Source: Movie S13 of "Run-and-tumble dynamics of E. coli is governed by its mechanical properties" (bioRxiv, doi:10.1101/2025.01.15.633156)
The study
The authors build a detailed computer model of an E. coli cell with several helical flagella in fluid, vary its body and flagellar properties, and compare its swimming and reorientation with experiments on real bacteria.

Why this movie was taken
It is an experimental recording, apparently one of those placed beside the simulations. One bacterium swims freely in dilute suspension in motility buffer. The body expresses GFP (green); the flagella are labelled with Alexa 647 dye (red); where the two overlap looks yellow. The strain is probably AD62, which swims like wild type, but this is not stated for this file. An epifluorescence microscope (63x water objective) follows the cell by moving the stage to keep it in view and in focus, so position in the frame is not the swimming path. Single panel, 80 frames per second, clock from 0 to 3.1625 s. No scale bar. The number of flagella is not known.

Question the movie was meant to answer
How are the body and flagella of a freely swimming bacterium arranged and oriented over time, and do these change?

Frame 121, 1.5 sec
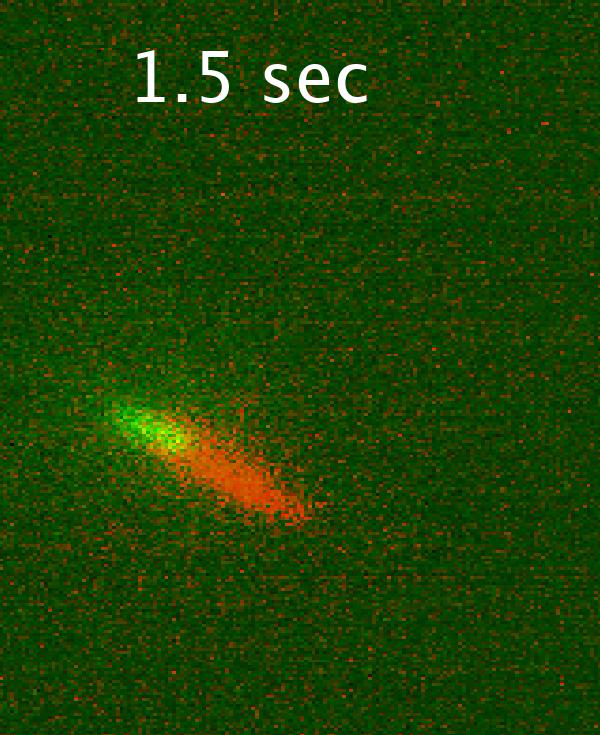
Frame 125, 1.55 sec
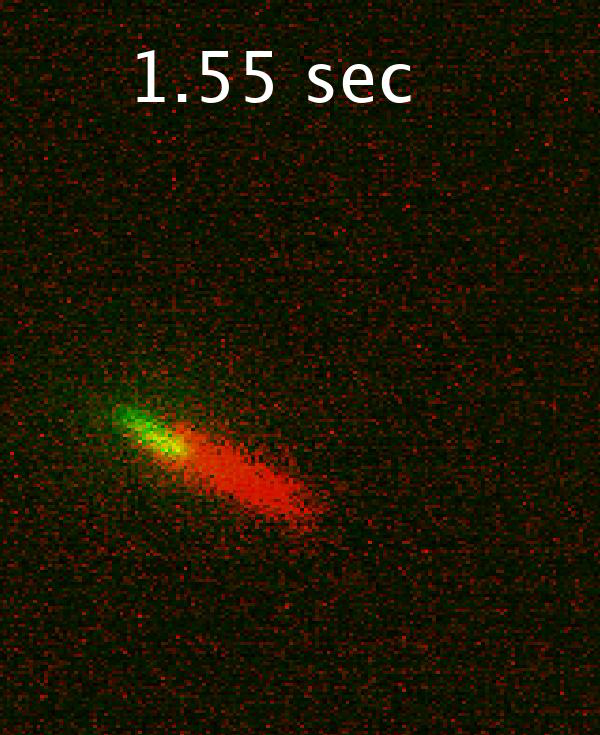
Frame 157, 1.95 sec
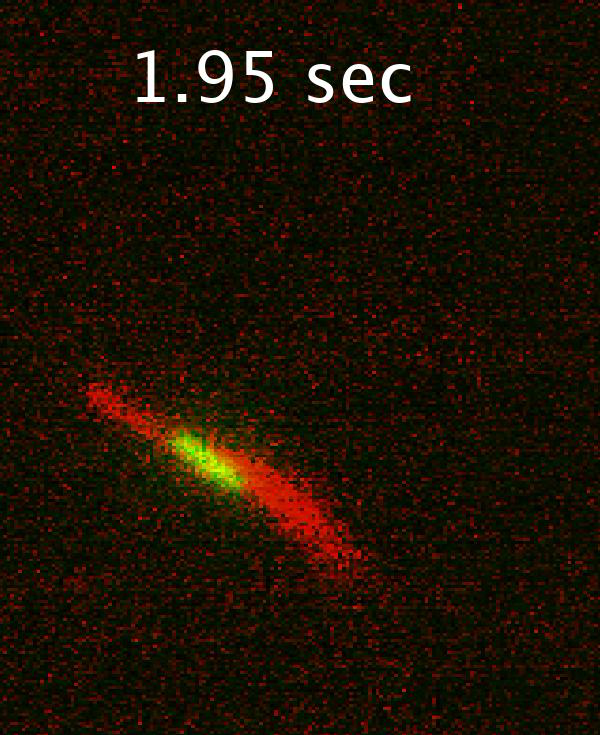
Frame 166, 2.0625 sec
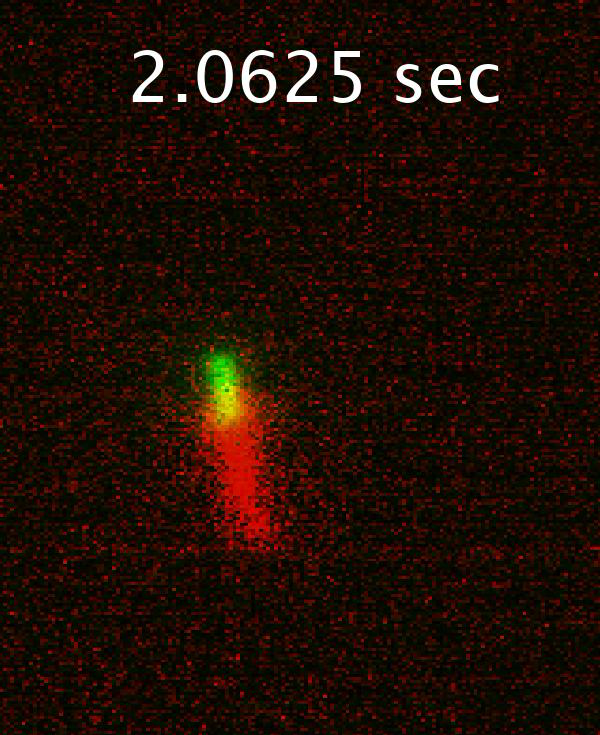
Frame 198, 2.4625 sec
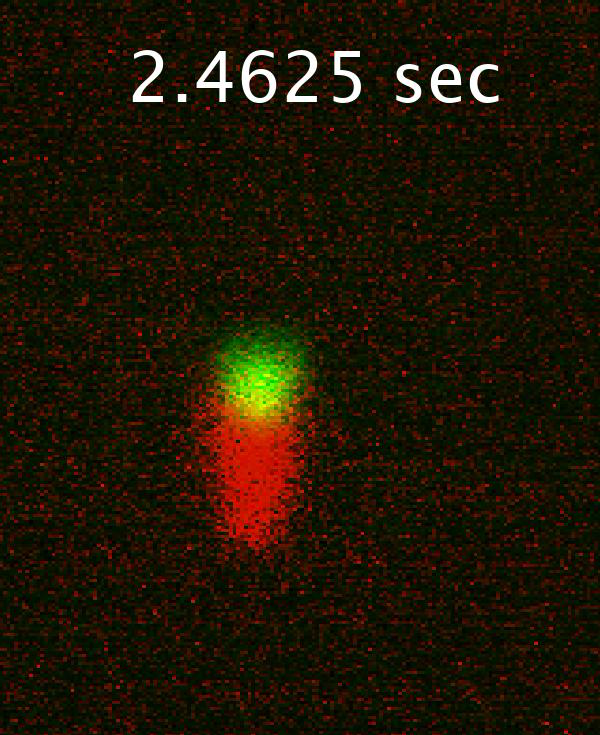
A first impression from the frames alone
Stable opposed arrangement, with one filament straight ahead while the bundle trails. Seen: from about 1.89 s the strand swings into line with body and bundle, and at 1.95 and 1.9875 s all three form an almost straight chain. Known: drag should fold a passive filament rearward on a cell moving forward, and a flexible hook under compression tends to buckle. Inference: a sustained straight chain suggests that the front filament pulls, or that the cell is nearly stalled or moving the other way. It could be a temporary puller-pusher or tug-of-war state rather than a disordered tumble. Stage tracking hides the motion needed to decide.

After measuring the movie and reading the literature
A tumbling bacterium holds one flagellum straight ahead
In one of about four tumble-like episodes in this recording, a freely swimming E. coli held about a third of its flagellar fluorescence ahead of its body for roughly 0.11-0.13 seconds while the rest trailed behind; a second recording shows the same arrangement, and a third does not.

What could not be tested comes first: the rotation and handedness of the front filament, the swimming velocity and the depth cannot be measured here. The arrangement is seen; its cause is not.

E. coli swims with its flagella gathered behind the body. In a tumble, one or more filaments leave the bundle. The question was whether one filament really stays straight ahead while the bundle trails.

It does, once in about four second-arm episodes of this recording. A thin strand leaves the bundle near frame 136, wanders, and then forms a near-straight chain with body and bundle. The angle between strand and bundle is 162-178 degrees in ten consecutive frames, 153-162, or 0.11-0.13 s; a second analysis with a fixed rule picks the same ten frames plus one isolated frame. The strand holds about 30% of the red signal, against 2-5% in runs, and total red is roughly conserved. It then collapses and one bundle re-forms.

Two details change the picture. Red covers the front half of the body (88 grey levels against 29-43 in runs), and in some frames the strand can be followed beside the body towards the bundle. It probably starts behind the leading pole. The chain also is not rigid: the strand changes sides as the body wobbles, although that correlation is partly geometric.

The best reading, by inference, is a reversed filament actively opposing the bundle. The usual pairings of handedness and rotation push towards the base, so a front filament would normally oppose the bundle; pulling requires a reversed filament that is still left-handed. The apparent shortening and re-extension before the chain may be tilt out of the plane, so it does not prove activity.

The state recurs in S16 (frames 26-35 and 38-42) and is absent in all 126 frames of S14; S1 appears to be an excerpt of this recording. It is not stated whether S16 is another cell. There the front share climbs from about 0.3 to 0.55 and then 0.91 as the bundle passes across, leaving a thin wavy strand last; turning out of plane makes the end uncertain. The S15 simulation did not produce a chain in the frames viewed.

The paper labels S13 as one reverted flagellum and prints the S16 arrangement in Fig. 10a left without measuring it. Flagella rolling from tail to head are known in E. coli lacking CheY, mainly in jammed cells. This is a new case of a known kind. What may be new, one intermediate with two outcomes, rests on one case of each, and the classic filament-imaging papers could not be checked.

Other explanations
1. Front filament pulls (clockwise but still left-handed), the first reader's idea: about 15%. For: straight chain, forward position. Against: clockwise E. coli filaments usually change form and the arm lasts about 0.35 s; form not measured.
2. Passive filament carried ahead because the cell is nearly stalled or backing up: about 13%. For: no velocity data; re-extension may be only tilt. Against: wobble continues, so motors are still turning.
3. Projection as the whole explanation: about 5%. Depth is unmeasured, so true angles may be lower. Against: angle and reach stay steady over ten frames (front reach 142-162 px in 154-162).
4. Display, splice or bleed-through artefact, second cell or loose filament: about 2%. Against: no repeated frames, run controls negative, strand leaves from and returns to the bundle with total red roughly conserved.

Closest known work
Nearest opened: PMC7326100. E. coli delta-cheY cells reverse without motor switching; filaments roll from tail to head and re-bundle, in jammed or thin-layer cells; it cites Turner 2010 for wild-type reversal with polymorphic change. Same: flagella pass to the head end. Left as new here: a measured opposed chain in a tracked, freely swimming cell in dilute suspension, with the strand returning.
PMC12173490 (opened, passages): published version of the source; same movies and competing-thrust idea; no sustained chain in the passages read.
PMC8291660 (opened, passages): tumble model with semi-coiled filaments anywhere on a spherical body, so opposition is allowed; no imaging.
PMC7522084 (opened, passages): E. coli with a curly FliC mutation swims forward and backward; the filament does not change form.
PMC7010408, PMC6158295, PMC5711944, PMC3917375 (abstracts only): push-pull, bipolar and wrapped bundles in other species; flagellar states in E. coli.
My searches did not return the original fluorescent-filament papers (Turner and co-workers 2000, 2010, 2016), so an earlier picture of this state cannot be excluded.

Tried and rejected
Repeated or spliced frames: none. Green-to-red bleed-through: rejected by run controls. Velocity from frame position: unusable because the stage follows the cell. Stalled motors: not supported because wobble persists, but a slower roll is within resolution. Helix form from strand width: 20-30 px, too blurred. Front reach of 59 to 162 px as proof of activity: withdrawn, because it was measured along the bundle axis and mixes swinging with length. S16 outer extents: contaminated by background speckle. Second-arm detections in defocused frames (S13 185-240, S16 45-53): discounted.

